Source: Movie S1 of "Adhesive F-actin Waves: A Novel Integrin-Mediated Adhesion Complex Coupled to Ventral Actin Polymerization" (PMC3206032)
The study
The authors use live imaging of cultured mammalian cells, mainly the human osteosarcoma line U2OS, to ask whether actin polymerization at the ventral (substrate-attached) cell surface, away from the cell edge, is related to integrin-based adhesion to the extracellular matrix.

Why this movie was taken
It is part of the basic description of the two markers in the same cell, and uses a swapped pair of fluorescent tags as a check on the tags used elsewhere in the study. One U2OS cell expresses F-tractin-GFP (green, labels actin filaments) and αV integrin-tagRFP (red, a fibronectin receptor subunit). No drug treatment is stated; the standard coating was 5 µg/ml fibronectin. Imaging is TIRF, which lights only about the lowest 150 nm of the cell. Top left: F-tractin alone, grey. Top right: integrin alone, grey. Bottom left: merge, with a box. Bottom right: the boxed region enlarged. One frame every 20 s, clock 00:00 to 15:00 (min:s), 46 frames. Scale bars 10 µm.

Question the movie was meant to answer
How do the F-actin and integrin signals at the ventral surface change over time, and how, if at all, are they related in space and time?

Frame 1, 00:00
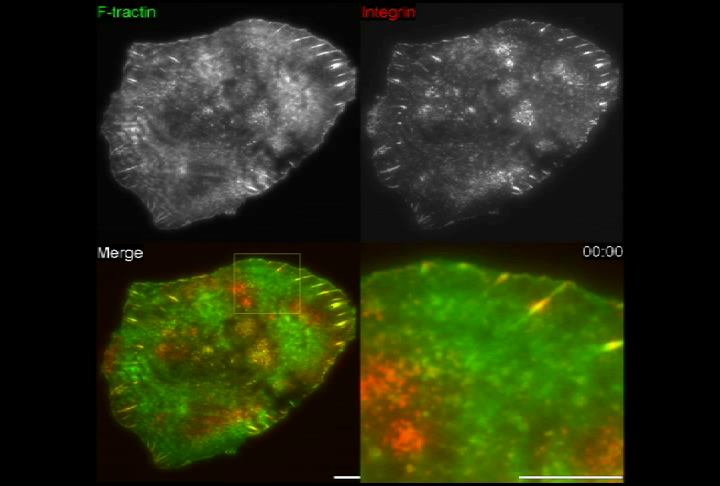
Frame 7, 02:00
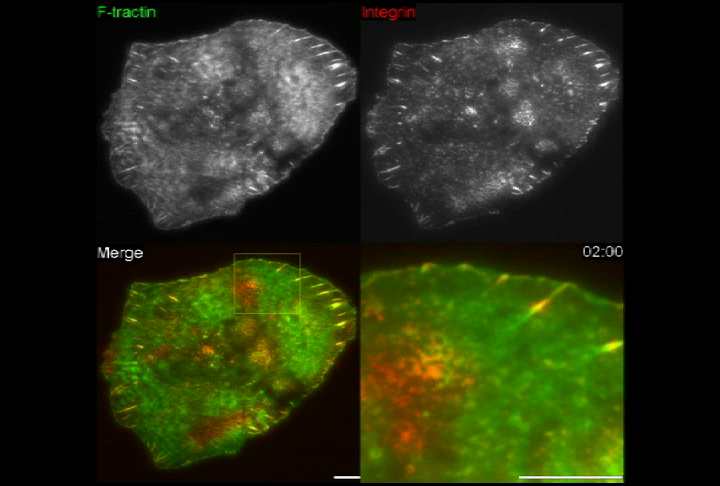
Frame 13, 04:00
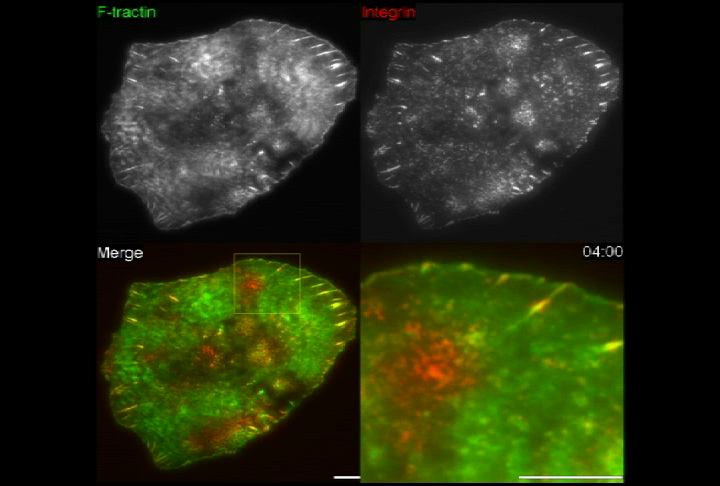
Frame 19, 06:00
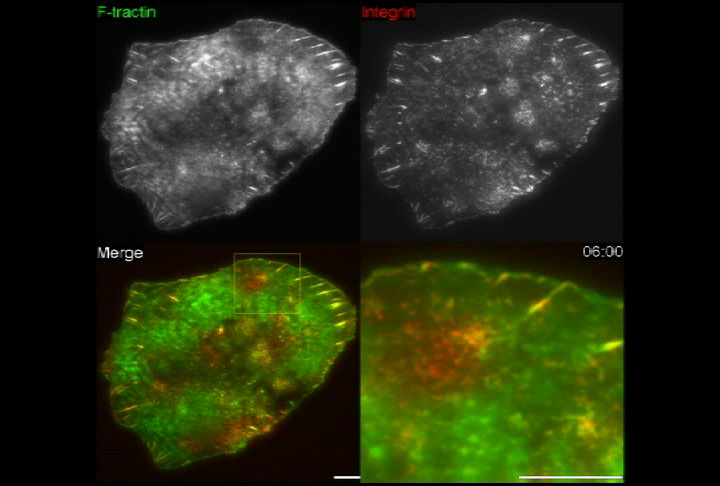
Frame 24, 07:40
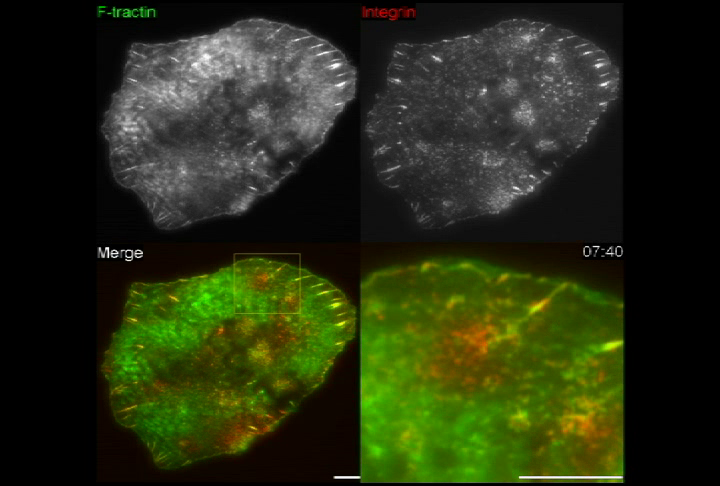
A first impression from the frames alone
One site runs the sequence backwards: integrin first, F-actin later, in place. From about 00:00 to 06:20 this structure is dominated by αV integrin while F-tractin around it is weak. From about 07:00 it becomes mixed as the actin territory spreads nearby, and by 14:20-15:00 it is F-tractin-dominated and looks brighter than adjacent cortex. The notes describe actin, then overlap, then integrin, and actin returning to vacated ground. They do not describe actin concentrating on an integrin cluster that never visibly left. Inference: residual matrix-bound integrin could mark a site for renewed actin assembly, which would make the coupling two-way. Alternatively, integrin bleaching plus a general actin rise could mimic the switch.

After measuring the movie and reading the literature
Returning actin builds over a fixed integrin patch
One small integrin patch near the cell edge stays put and turns from red to green, mainly because actin rises across its surroundings while the red signal fades; actin was already enriched there in the first frame, so a reversed order is not shown, although it gains slightly more than its surroundings.

What failed first: the order 'integrin, then actin' cannot be established. Actin is already about 25 % enriched at this site in the opening frames, and nothing earlier was filmed. Cause is also untested, and there is no replicate in a second cell.

What is seen is one forked αV cluster, about 2 µm across, fixed for 15 minutes just inside the margin. It turns from orange to green. Drift, saturation and repeated frames do not explain this. Integrin never leaves: it dims by about a third, but its ring dims nearly as much, so contrast stays near twofold. Bleaching probably contributes; the whole cell loses about 20 %.

Actin at the site falls from 90 to 60 units by 4-5 minutes and climbs to 121, while its ring goes 76, 52-54, 88. Much of the switch is therefore the surrounding actin territory leaving and returning: a constant site-to-surround ratio describes the site's actin course with R2 0.945. It does not describe it fully. At similar surround levels the excess is 16 units at the start and 23-26 late, and a steeper line fits better. The ratio rises to 1.31-1.35 in the last minute and a half. Compared with shifted copies of the same outline the proportional gain is not exceptional, equalled by 5 of 87 (trough to end) or 9 of 87 (start to end).

I then counted steady integrin puncta away from focal adhesions in this cell. Of 112, 98 carry more actin than their ring. When actin returns, 28 gain 0.1 or more in that ratio, against 108 of 1132 random positions and 3 of 34 steady actin spots without integrin; a spatial bootstrap keeps the difference above zero. The average effect is small, 0.044 against 0.026. It overturns my first, coarser test, which mixed in focal adhesions and found nothing. Against it, Arp3 in Movie S3 goes the other way, S2 has too few puncta, S4 cannot test it, and ordinary waves or membrane height could contribute.

The paper reports actin leading integrin by about 99 s for this tag pair, stationary integrin speckles, loss of actin waves when integrins are blocked, and a speculative feedback from integrin to actin. Two-way coupling is the authors' own suggestion. Stable integrin scaffolds with changing partners and actin-controlled plaques are known elsewhere.

I favour a stable cluster swept by a returning actin territory (about 60 %), with a real but small bias of actin toward persistent integrin possible (about 20 %).

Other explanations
1) Persistent integrin promotes extra actin when actin returns. For: 28 of 112 puncta vs 10 % of random, and 3 of 34 steady actin spots without integrin; 11 of the 56 steadiest puncta also gain 0.1 or more; late rise at the site. Against: mean effect only about 0.02 in ratio; Arp3 movie opposite; earlier tests gave p = 0.87 with focal adhesions included and p = 0.20; association only. Actin was there at 0:00, so no order is shown. About 0.2 as the main account.
2) Ordinary actin-then-integrin waves passing over puncta, so integrin partly reports the actin. For: the less steady half gains more (0.053 vs 0.034). Against: the site's integrin contrast is steady. About 0.07.
3) Bleaching illusion alone. Against: green doubles from its minimum (60 to 121). About 0.03.
4) Membrane closer to the glass. For: would brighten TIRF signal; IRM shows waves alter closeness (Fig 4). Against: integrin contrast should rise too, and rises at most about 10 %. No membrane marker; about 0.1.
5) Flat clathrin lattice/reticular adhesion: a question of identity, compatible with all; no marker, cannot tell.

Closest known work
Nearest: PMC3206032 (source, opened): actin first, stationary integrin speckles, proposed two-way feedback. Left as new: only a small statistical tie, in one cell, between persistent αV puncta and where returning actin is densest.
PMC5511353 (opened, keyword passages): clathrin plaques contain integrin β5, associate with F-actin, controlled by N-WASP/Arp2/3; differs: HeLa, clathrin-defined, no ventral waves in passages read.
PMC10920918 (opened, keyword passages): focal and non-canonical adhesions interconvert on a stable αVβ5 scaffold; same: integrin stays while partners change; differs: paxillin/stonin1, not actin waves.
PMC10225744, PMC6148028 (abstracts only, not opened): long-lived αvβ5 plaques; identity analogy only.

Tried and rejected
Cannot be run here: replication in a second F-tractin/integrin TIRF cell, a membrane-height marker, integrin perturbation, clathrin/β5 label; recording before 0:00 to establish order.
Absolute gains at high-integrin pixels were not taken as recruitment because standing enrichment predicts them. A check's absolute null has overlapping copies and a site chosen after looking; the proportional version is weaker (5 of 87 and 9 of 87). My first conclusion of no population effect (p = 0.87) included peripheral focal adhesions; leaving them out gives p = 0.049 and p = 0.011 vs a larger random set, so it was withdrawn. Several cut-offs were tried, so these p values are exploratory. Head/leg split showed green rising in both parts.

